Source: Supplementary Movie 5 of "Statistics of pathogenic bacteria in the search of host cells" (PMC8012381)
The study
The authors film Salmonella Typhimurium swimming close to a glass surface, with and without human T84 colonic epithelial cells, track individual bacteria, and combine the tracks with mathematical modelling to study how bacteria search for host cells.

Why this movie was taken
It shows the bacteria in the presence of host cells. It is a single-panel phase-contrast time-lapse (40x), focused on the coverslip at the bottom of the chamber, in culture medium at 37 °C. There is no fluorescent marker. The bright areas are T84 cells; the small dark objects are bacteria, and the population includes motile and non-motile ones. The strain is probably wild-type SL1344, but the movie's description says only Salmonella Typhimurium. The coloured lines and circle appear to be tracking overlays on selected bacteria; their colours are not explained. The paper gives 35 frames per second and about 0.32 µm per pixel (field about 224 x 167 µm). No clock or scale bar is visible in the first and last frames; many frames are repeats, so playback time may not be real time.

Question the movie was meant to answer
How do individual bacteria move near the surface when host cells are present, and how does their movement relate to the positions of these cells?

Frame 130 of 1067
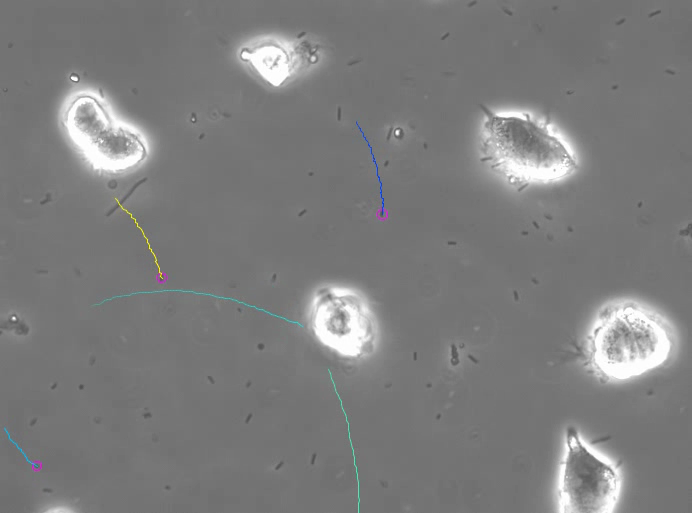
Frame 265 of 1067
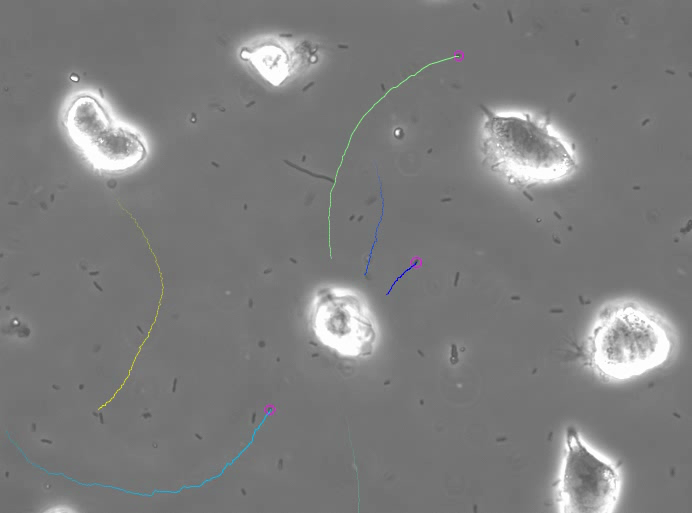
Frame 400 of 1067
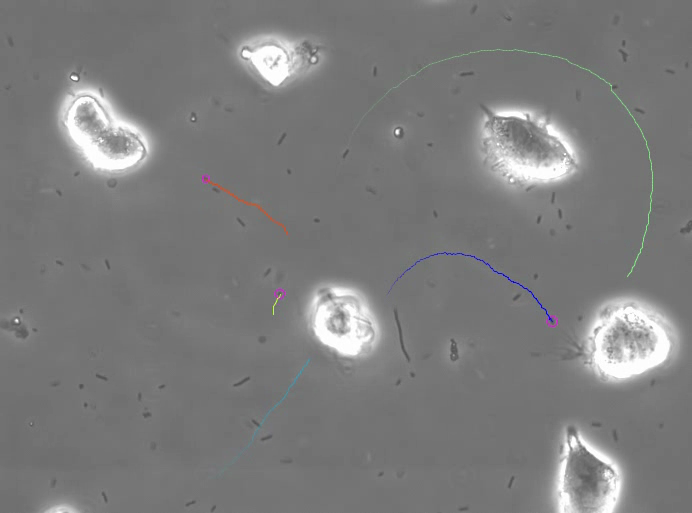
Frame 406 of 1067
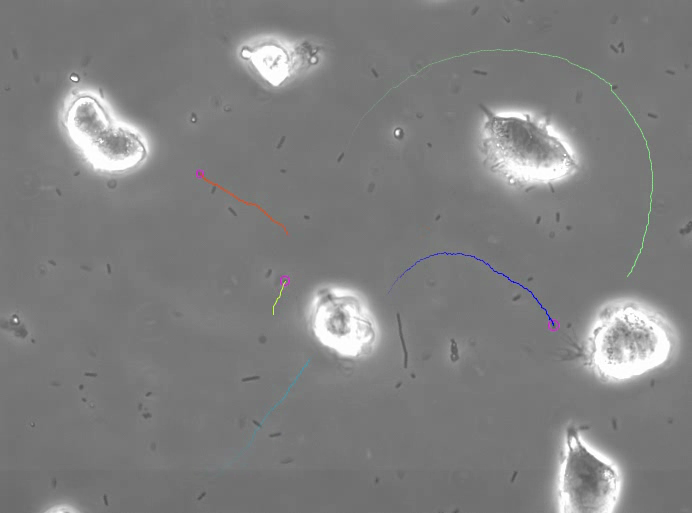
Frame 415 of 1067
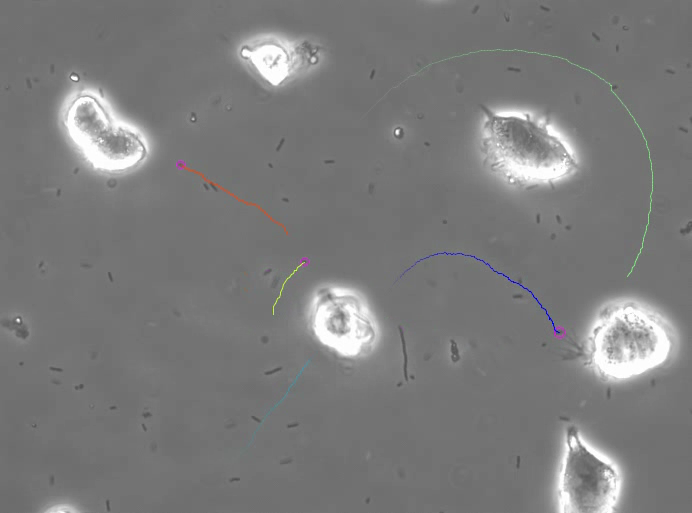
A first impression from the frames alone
Swimmers may cross a rounded host's footprint instead of only going round its rim. Two cases fit. Near 149-177 a small body enters the lower-right edge, is glimpsed inside the outline and emerges at the top. Later the long rod held on the right flank leaves at about 415-420. At 427 a long rod projects from the opposite, upper-left edge, and a rod of similar length (about 6-7 µm) swims on in that direction at about 1 µm per frame in 457 and 487. The speed needed to cross fits a straight transit if it left just after 415. Passing under a rounded cell that touches the glass over a small area, or over its top, would give a longer and more hidden contact than rim-following. The basal route would expose the membrane facing the glass.

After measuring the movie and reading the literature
Two Salmonella pass through a rounded cell's outline
In one movie, two swimming Salmonella crossed the outline of one rounded gut cell instead of going round it, and one lodged inside for about 158 movie frames first; whether they went beneath or over the cell is not shown.

What could not be tested comes first: the height of the bacteria. One focal plane cannot separate a route beneath a cell from one over it, and the two indirect measures I tried do not settle it.

What is seen is two bacteria crossing one cell, out of six whole cells in one movie. After subtracting a temporal median, a small bacterium can be followed from the lower-right edge of the central rounded T84 cell at frame 149 to its top at 177. Its distance from the cell's centroid falls from 12.2 to 4.2 µm and rises to 10.4 µm, a chord and not a rim path. A long rod enters from open glass at the right at 241-253, lies inside the outline from about 255 to 413, turns, is seen inside at 423 and 425, and leaves at the upper left. Its length agrees before, during and after, and it passes 4.7 µm from the centroid. The first reader inferred this transit from timing and put the rod on the flank; one rod made the whole journey.

The preferred route is the wedge between the overhanging cell and the glass, at about 60%. The microscope was focused on the coverslip, the bodies do not look blurred, and both routes skirt the dark central disc, which might be the attached base. Against this, apparent width shrinks with depth inside the outlines generally, so sharpness is not proof. The small bacterium slows inside, but the long rod moves faster while leaving than afterwards. About a fifth of the outline is saturated and it includes halo.

Passing through is not the rule. The first cyan bacterium hugs the rim, and three other cells show mainly rim, halo and corner tracks. An automatic search missed the known cases, so it says nothing about the rest; its hits in the top cell are flicker. Movie 1 has no host cells.

The source treats cells as circular obstacles. Its host-cell figures, including Supplementary Figs 4-6, 8 and 9, show no track inside a cell. The nearest known result is Salmonella stopping and docking at the base of rounded cells (PMC3406100); Campylobacter is known to migrate under epithelial cells (PMC3557275). What remains new is small: entry on one side of a rounded cell's outline, a reversible stop in one of two cases, and exit on another side. The cause of the stop and any effect on invasion are untested.

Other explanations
1. Over the top of the cell. FOR: Salmonella swims over cell surfaces (PMC3406100); not excluded by the width test; case D's speed shows no confinement. AGAINST: no obvious blur and no visible change of focus on entry or exit. About 0.25.
2. Only halo is crossed and the true cell edge is missed. FOR: the outline includes halo, and many other tracks lie in that band. AGAINST: A and D come within 4.2-4.7 µm of the centroid, inside visible contours. About 0.08 for A and D; likely for many others.
3. Along a groove or fold on the cell's side, between top and base. FOR: the right side has membrane contours. AGAINST: nothing specific. About 0.07.
4. Round the rim. AGAINST: chord distances. Below 0.03 for A and D; true of the cyan bacterium.
5. A different rod came from open glass at 427. AGAINST: followed inside at 423 and 425 while the parked rod vanishes. About 0.03.

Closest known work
NEAREST: PMC3406100 (opened). S. Typhimurium swims near surfaces, stops reversibly and docks at the base of rounded cells. Same: organism, stops of seconds, leaving again. Left as new: entry through one side of a rounded cell's outline and exit through another; the passages I read do not describe it.
PMC3557275 (opened): Campylobacter jejuni migrates underneath epithelial cells ('subvasion') and invades from the base. Same: motile bacteria using the space under cells. Differs: species, slower infection end points by confocal; that the Salmonella here were underneath is not shown.
PMC9325389 (opened): long S. Typhimurium doublets swim straighter on glass and over monolayers; atop cells.
PMC6739365 (opened): E. coli scattering from solid 3 µm colloids in a chamber made to prevent squeezing through gaps.
PMC5155295 (not opened, abstract): Pseudomonas swimming near host cell surfaces.

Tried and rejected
Width as proof of glass level: withdrawn, because width shrinks with depth in the outlines generally. Slowing as proof of confinement: withdrawn, because D speeds up. Automatic counting of transits: rejected, as it missed both known cases in the central cell. Its candidates in the top cell are flicker of internal structure. The rod at 427 coming from open glass: rejected. The very long filament as the crossing rod: rejected. The cyan and next drawn track as a third transit: it is rim-following. Exact-repeat check found only 237-239 among kept frames; only every second file frame was kept.

